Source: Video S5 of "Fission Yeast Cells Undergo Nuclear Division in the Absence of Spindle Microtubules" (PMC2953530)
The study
The authors treat fission yeast (Schizosaccharomyces pombe) with carbendazim (MBC), a drug that depolymerises microtubules, and examine what happens to the nucleus, spindle pole bodies (SPBs) and chromosomes. S. pombe mitosis is closed: the nuclear envelope stays intact.

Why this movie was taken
To follow kinetochores relative to SPBs in live MBC-treated cells. The cells are cdc11-119, a temperature-sensitive mutant that cannot complete cytokinesis at 36.5°C. They were shifted from 25°C to 36.5°C for 3 h in 50 µg/ml MBC, then filmed at 36°C, still in MBC. Cut11-mCherry (presumably red) marks the nuclear envelope and also accumulates on SPBs in early mitosis, so it serves as a marker of mitotic commitment. Ndc80-GFP (presumably green) labels kinetochores of all three chromosomes. Single merged panel. The caption gives a frame every 15 s for 10 min, but the file has 52 frames, so total duration is uncertain; no clock is printed. Scale bar 5 (presumably µm).

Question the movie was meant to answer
With microtubules depolymerised, where are the kinetochores relative to the SPBs and to each other over time?

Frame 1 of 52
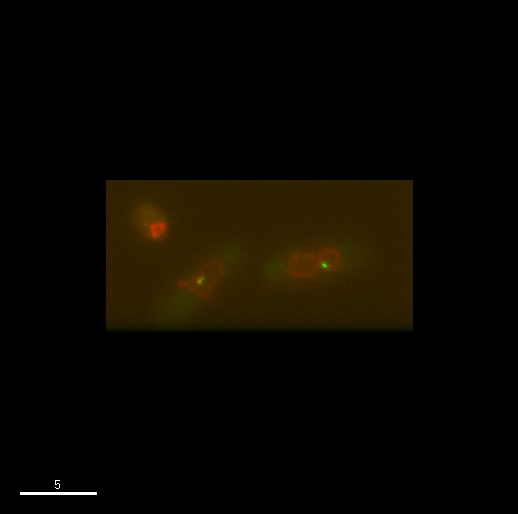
In fission yeast, the duplicated SPBs sit in the nuclear envelope and normally nucleate a spindle inside the closed nucleus. Its microtubules push the SPBs apart, capture the kinetochores and pull sister chromatids to opposite ends. In interphase, the centromeres of all three chromosomes are known to cluster beside the SPB; at mitotic entry they normally let go and depend on microtubules for recapture. MBC removes those microtubules, so the test is whether kinetochores stay together, stay near the SPBs or scatter.

At the start, Ndc80 is gathered at one site in each of the two readable cells, so their kinetochores are clustered, not dispersed. In the middle cell that site is already elongated, with a brighter and a dimmer part about 0.3 µm apart by the scale bar. A Cut11 focus lies on the brighter part, suggesting SPBs loaded with Cut11 and thus commitment to mitosis. Its nuclear envelope is elongated and irregular, with a small projection on one side. The right-hand nucleus has two unequal, touching lobes, and its compact kinetochore cluster sits near their junction, on the smaller lobe's side; no distinct Cut11 focus stands out, so its stage is unclear. Whether these lobes are separating or the nucleus is merely deformed cannot be judged yet. The third cell, with dense, collapsed-looking Cut11 and no clear kinetochore signal, is probably unhealthy and uninformative.

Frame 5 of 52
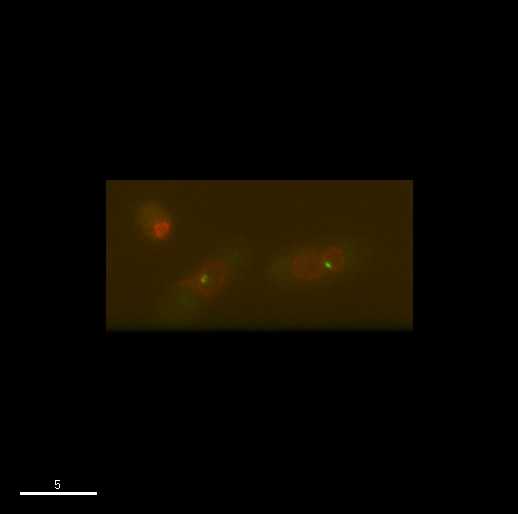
Without spindle microtubules, the kinetochores hold together and stay put over this first minute or so (at the captioned 15 s interval). In the middle cell, Ndc80 remains one elongated cluster with a brighter and a dimmer part still about 0.3 µm apart, and no kinetochore drifts off into the nucleoplasm. The whole field shifts together, so that movement is not chromosome transport. Persistent clustering fits centromeres still tethered at or near the SPBs, though a minute is too short to exclude slow release.

The Cut11 focus stays distinct on the brighter part of the cluster, so these kinetochores keep their place at a probable SPB. It dims somewhat more than the envelope does. Cut11 could be starting to leave the SPB, as it does later in mitosis, but the difference is too small to separate from bleaching.

The right-hand nucleus keeps its two touching lobes, with kinetochores still at their junction. The lobes are not visibly separating, and its kinetochores have not split into two groups, so there is no sign of chromosome segregation yet.

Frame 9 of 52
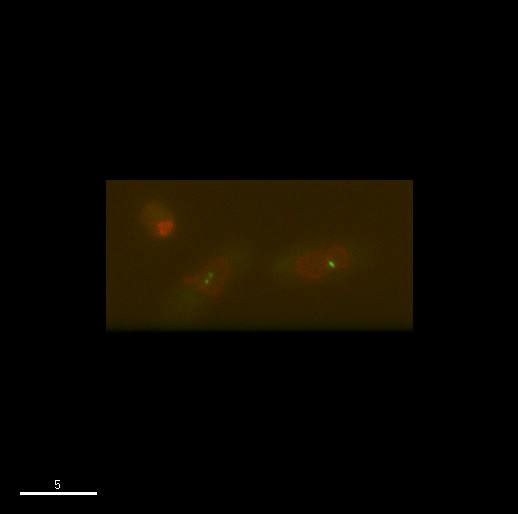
The middle cell's SPB loses most of its Cut11 just as its kinetochores come apart into two groups, even though MBC should have removed the microtubules that normally move them. The two parts of the Ndc80 cluster move from about 0.3 to nearly 0.5 µm apart within the minute and resolve into a compact focus near the nuclear projection and a looser one deeper in the nucleus. Meanwhile the Cut11 focus on the compact group falls to about a quarter of its strength, while the surrounding envelope loses only about a fifth and the Ndc80 at the same spot stays bright and sharp. Bleaching or a focus change would not do this, so Cut11 is probably leaving the SPB. In normal mitosis Cut11 is recruited to SPBs from prophase until mid-anaphase (PMC5981266), so the cell is probably moving on through mitosis.

The cause of the widening is open. Two SPBs may be moving apart in the envelope, each carrying kinetochores. Alternatively, some centromeres have been released and are diffusing away while others stay tethered. No Cut11 focus marks the looser group. Two groups do not by themselves show that sister chromatids have separated.

The right-hand cell keeps one tight kinetochore cluster at the junction of its lobes, so the cells are not behaving in step.

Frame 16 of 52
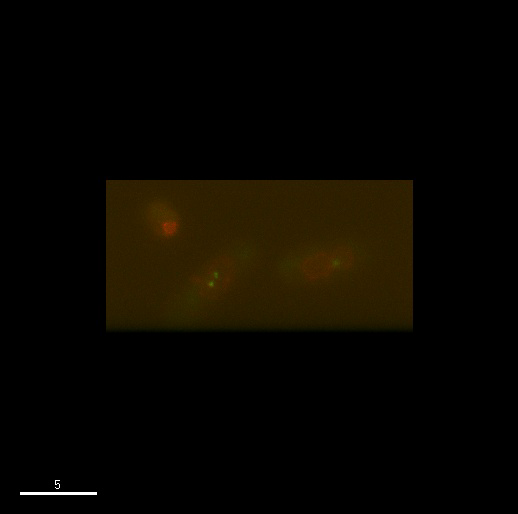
The middle cell's kinetochores now behave as two discrete groups that keep moving apart slowly. Over about 1.75 min at the captioned interval, the gap between the Ndc80 foci grows from roughly 0.5 to 0.65 µm along nearly the same axis. The deeper group stays a little broader than the compact one, but neither breaks up.

This favours two cohesive clusters, perhaps each tethered to its own SPB, over centromeres released singly, which would be expected to wander or break into more foci. The rate, about 0.1 µm/min, is well below the 0.3-0.5 µm/min at which anaphase spindles elongate even without kinesin-6 (PMC6391065), so it probably does not use a fully working spindle. SPBs drifting apart in the nuclear envelope could explain it, as could residual microtubules. Toward the end of the interval a faint Cut11 spot can be made out on the compact group, fitting an SPB that still holds it; the deeper group has none, so its attachment remains unproven, as does sister separation.

The right-hand cell's kinetochores stay in one group at the lobe junction. Their Ndc80 falls to about a quarter while the middle cell's stays bright, so the group is most likely leaving focus; bleaching would have dimmed both.

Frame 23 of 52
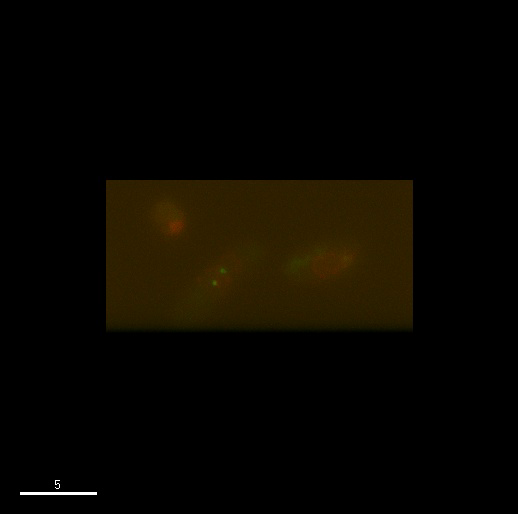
The middle cell's kinetochore groups keep separating, then slow. The gap between Ndc80 foci grows from about 0.65 to 1 µm, nearly all in the first 1.25 min at the captioned interval, then levels off with the axis little changed. That burst, about 0.3 µm/min, comes close to slow spindle elongation, so speed alone does not rule out residual microtubules. The nucleus stays a single elongated body and does not visibly stretch with them, so this is not anaphase-like nuclear division.

A weak Cut11 spot sits directly on the compact group through this interval, moving with it, which supports an SPB holding these kinetochores in the envelope. The deeper group, again irregular as if several kinetochores are held loosely together, has no such partner, so its tethering is still an inference. The pause could mean that SPBs drifting in the envelope meet resistance, or that the groups are now moving partly along the viewing axis.

In the right-hand cell, the single kinetochore cluster shifts from the lobe junction into the smaller lobe, brightens briefly beside local Cut11, then fades from view. The smaller lobe shrinks in outline at the same time, so the nucleus has probably tilted or left focus; its kinetochores cannot be said to have dispersed.

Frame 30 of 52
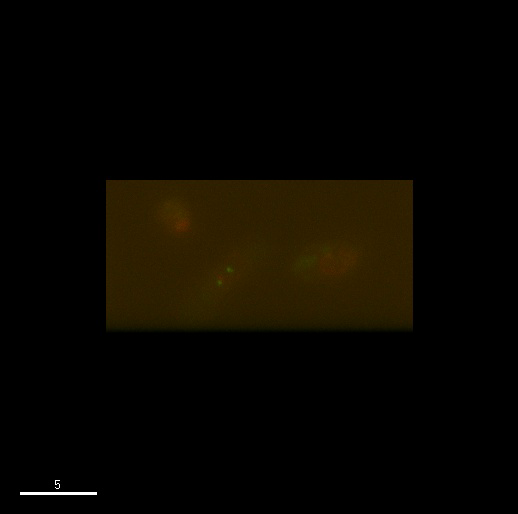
The middle cell's kinetochores have settled into a stable two-group arrangement instead of progressing to segregation. After at most a slight further widening, the Ndc80 foci hold about 1.0 to 1.1 µm apart along almost the same axis for the rest of the roughly 1.75 min interval. This plateau supports the slowing noted before. Freely diffusing centromeres would be expected to change spacing and direction more, so each group is probably anchored, and spindle elongation is not driving them apart.

The deeper group stays irregular, with a small side extension that comes and goes, as if several kinetochores are packed unevenly, but none leaves. A faint Cut11 patch sits beside the compact group near the projection in several frames. It could be an SPB or merely a fold of envelope, and the deeper group has no clear counterpart, so SPB anchoring remains unproven.

The right-hand cell shows no resolvable kinetochore focus, only diffuse signal beside its nucleus; with its envelope also blurred, its kinetochore arrangement is unreadable.

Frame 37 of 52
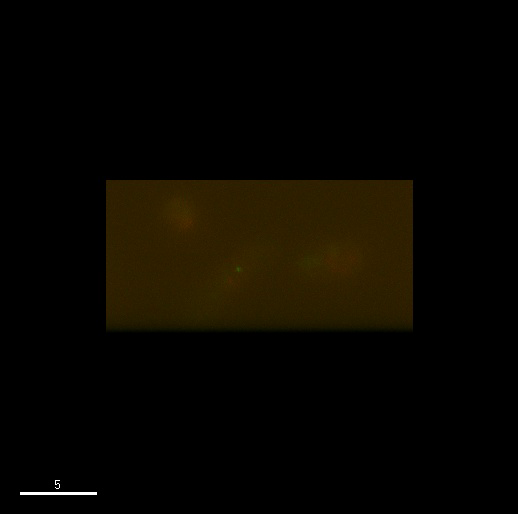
The two kinetochore groups of the middle cell do not rejoin; one of them drops out of view. Ndc80 in the compact group near the projection fades over about 45 s at the captioned interval and is then no longer resolved. Until it is lost, it stays about 1 µm from the deeper group, which neither moves toward it nor clearly gains signal.

Uniform bleaching should have dimmed both groups, yet the deeper one remains distinct, so the fading group has most likely left the focal plane. Loss of Ndc80 from one group alone is less likely, since kinetochores are known to retain it through mitosis. Part of the separation may therefore run along the viewing axis, making the earlier plateau less secure as evidence for anchoring.

The deeper group becomes rounder and remains cohesive. A faint Cut11 patch persists close to where the lost group sat, but it could be envelope rather than an SPB. The right-hand cell remains unreadable.

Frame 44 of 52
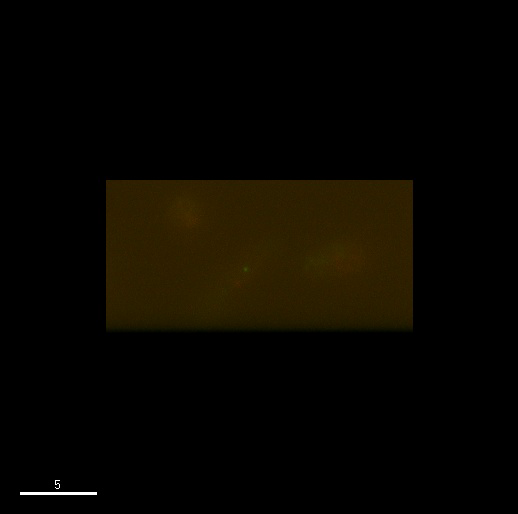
The middle cell's remaining kinetochores stay together as one compact group, with no sign of scattering or of a new split over about 1.75 min at the captioned interval. Ndc80 brightens and dims slightly between frames, but the focus never breaks up. Its displacement largely follows the drift of the neighbouring nuclei, so the kinetochores are not being carried across the cell.

The faint Cut11 patch keeps its place about 1 µm from this group, close to where the other kinetochores were last seen. That steady spacing suggests both are held within the same nuclear structure, and the patch could be an SPB whose kinetochores now lie out of focus. It could equally be a remnant of visible envelope, and the surviving Ndc80 focus still has no clear Cut11 partner. The lost group does not reappear, so the movie cannot tell whether the two groups remain apart. The right-hand cell's kinetochores remain unresolved.

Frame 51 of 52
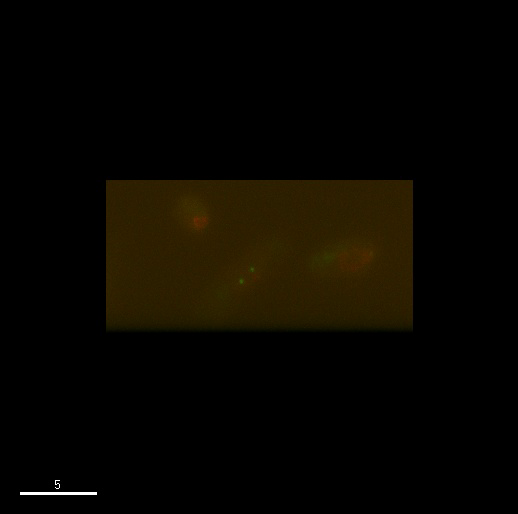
The middle cell's kinetochores are still in two separate groups. Ndc80 dims to near invisibility while all the nuclei blur together, then both foci return as the envelopes sharpen, so the group that vanished earlier had left focus and had neither lost Ndc80 nor rejoined its partner. The foci again lie about 1 µm apart on much the same axis, matching the earlier plateau. Freely diffusing kinetochores would be unlikely to keep that spacing for minutes, so each group is probably held in place and no spindle is elongating. Attachment through chromatin, or crowding inside the nucleus, could also limit their movement.

Both groups are now compact and lie along one side of the faint Cut11 signal, fitting attachment at or near the envelope, probably to separated SPBs. Neither has its own distinct Cut11 focus at this stage, so that link and sister separation remain unproven.

The right-hand nucleus regains an elongated envelope outline, and a very faint Ndc80 spot appears at the smaller-lobe end, where its kinetochores were last seen. They have probably stayed clustered there, mostly out of focus, though the spot is too weak to say more.

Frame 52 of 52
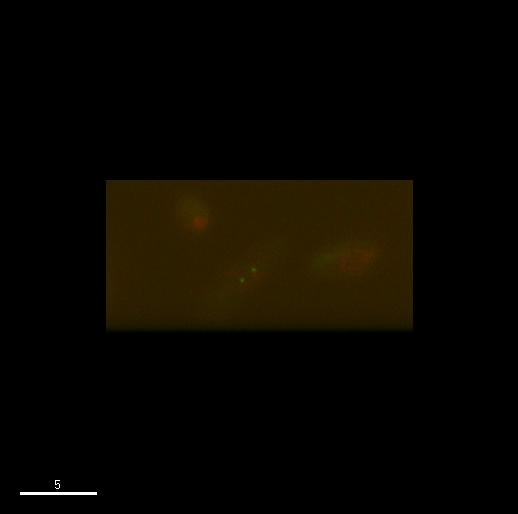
The middle cell's kinetochores do not change visibly over this last interval. The two compact Ndc80 foci stay about 1 µm apart, and the small turn in their axis is no larger than the frame-to-frame jitter, so neither group is being pulled further away or released.

Overall, one elongated kinetochore cluster has become two cohesive groups that moved apart slowly and then stopped, without scattering and without visible nuclear division. That is what separated SPBs, each holding kinetochores in the envelope, would probably produce without a working spindle. The faint Cut11 spot that sat on the compact group while the groups moved apart supports this for one of them. Cut11 beside the foci is now diffuse and marks no SPB at either one, and the movie cannot show whether the groups hold separated sisters.

The right-hand cell's Ndc80 spot stays barely visible at the smaller-lobe end, too faint to show whether it has split, so this two-group outcome rests on a single cell.

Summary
Fission yeast normally separate SPBs and capture kinetochores with spindle microtubules inside an intact nuclear envelope. Here MBC should have removed those microtubules. Times assume 15 s per frame, which makes the file about 12.75 min instead of the captioned 10. Distances follow the printed scale bar, which makes these cells and nuclei about half the size of those in a companion movie (Video S2), so true distances may be larger.

At 0 min, Ndc80 marks one kinetochore cluster in each readable cell. In the middle cell it is already elongated, and a Cut11 focus lies on its brighter part, suggesting mitotic commitment. Between 1 and 2 min most of this Cut11 leaves as the cluster resolves into two groups about 0.5 µm apart. They reach about 1 µm by 5 min and remain near that spacing at 7.25 min, and a weak Cut11 spot sits on one group from about 3.5 to 5.5 min. That group leaves focus around 8 min, and both are visible again at the end, still about 1 µm apart. This probably reflects limited movement of two anchored groups without spindle elongation. No nuclear division is seen while the envelope is readable, but it later becomes too faint to exclude it. The right-hand cell keeps one cluster, at the junction and then in the smaller of its nuclear lobes, until it fades; a faint spot returns there at the end. The third cell is uninformative.

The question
The movie answers this partly. Relative to each other, the kinetochores start together (frame 1), form two groups (frame 9), and stay cohesive about 1 µm apart without visible scattering (frames 23, 30 and 52). Frame 44 shows only one group, because the other was out of focus.

Relative to the SPBs, the brighter part of the cluster lies on a probable SPB in frames 1 to 6, and the compact group it becomes keeps a faint Cut11 spot in frames 15 to 23. The deeper group never has one, so its link to a second SPB is inferred. Cut11 is a poor SPB marker once it has left. In the companion movie with the SPB protein Sad1 (Video S4, also in MBC), single clusters split into two and each Ndc80 focus stays with a Sad1 focus, which supports the same reading here. The movie cannot show whether the groups contain separated sisters. The splitting rests on one cell.

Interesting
1. The right-hand nucleus begins as two unequal, touching lobes, with its kinetochores at their junction. It resembles the nucleus in Video S2, which pinches into two unequal lobes about 30 min into filming in MBC, well after Cut11 has left its SPBs and with no elongated spindle in view. It may therefore be dividing without a spindle, which risks sending all centromeres into one lobe. Confidence is moderate at best, since these lobes are never seen to separate. Three-dimensional imaging with a chromatin marker and a nucleoplasmic marker, bleaching one lobe, would test their continuity.

2. The middle cell's kinetochores separate, then stop near 1 µm, beginning as Cut11 leaves the SPB. Release of a link between SPBs, followed by an envelope- or chromatin-based force, may move them until a tether resists; residual microtubules may also act. Confidence is moderate for the plateau and low for the cause. Tubulin and a permanent SPB marker could be imaged in z-stacks, then compared with cells carrying SPB-separation or kinetochore-tethering mutations.

3. The middle nucleus has a Cut11-rich projection, with the compact kinetochore group initially nearby. In Video S2, small envelope blebs also appear on the side of the nucleus carrying the SPBs, around the time Cut11 leaves them. Surplus envelope may be gathering where no spindle stretches the nucleus. Confidence is low. Electron tomography, or blocking membrane synthesis, would help distinguish this from a drug- or heat-induced deformation.

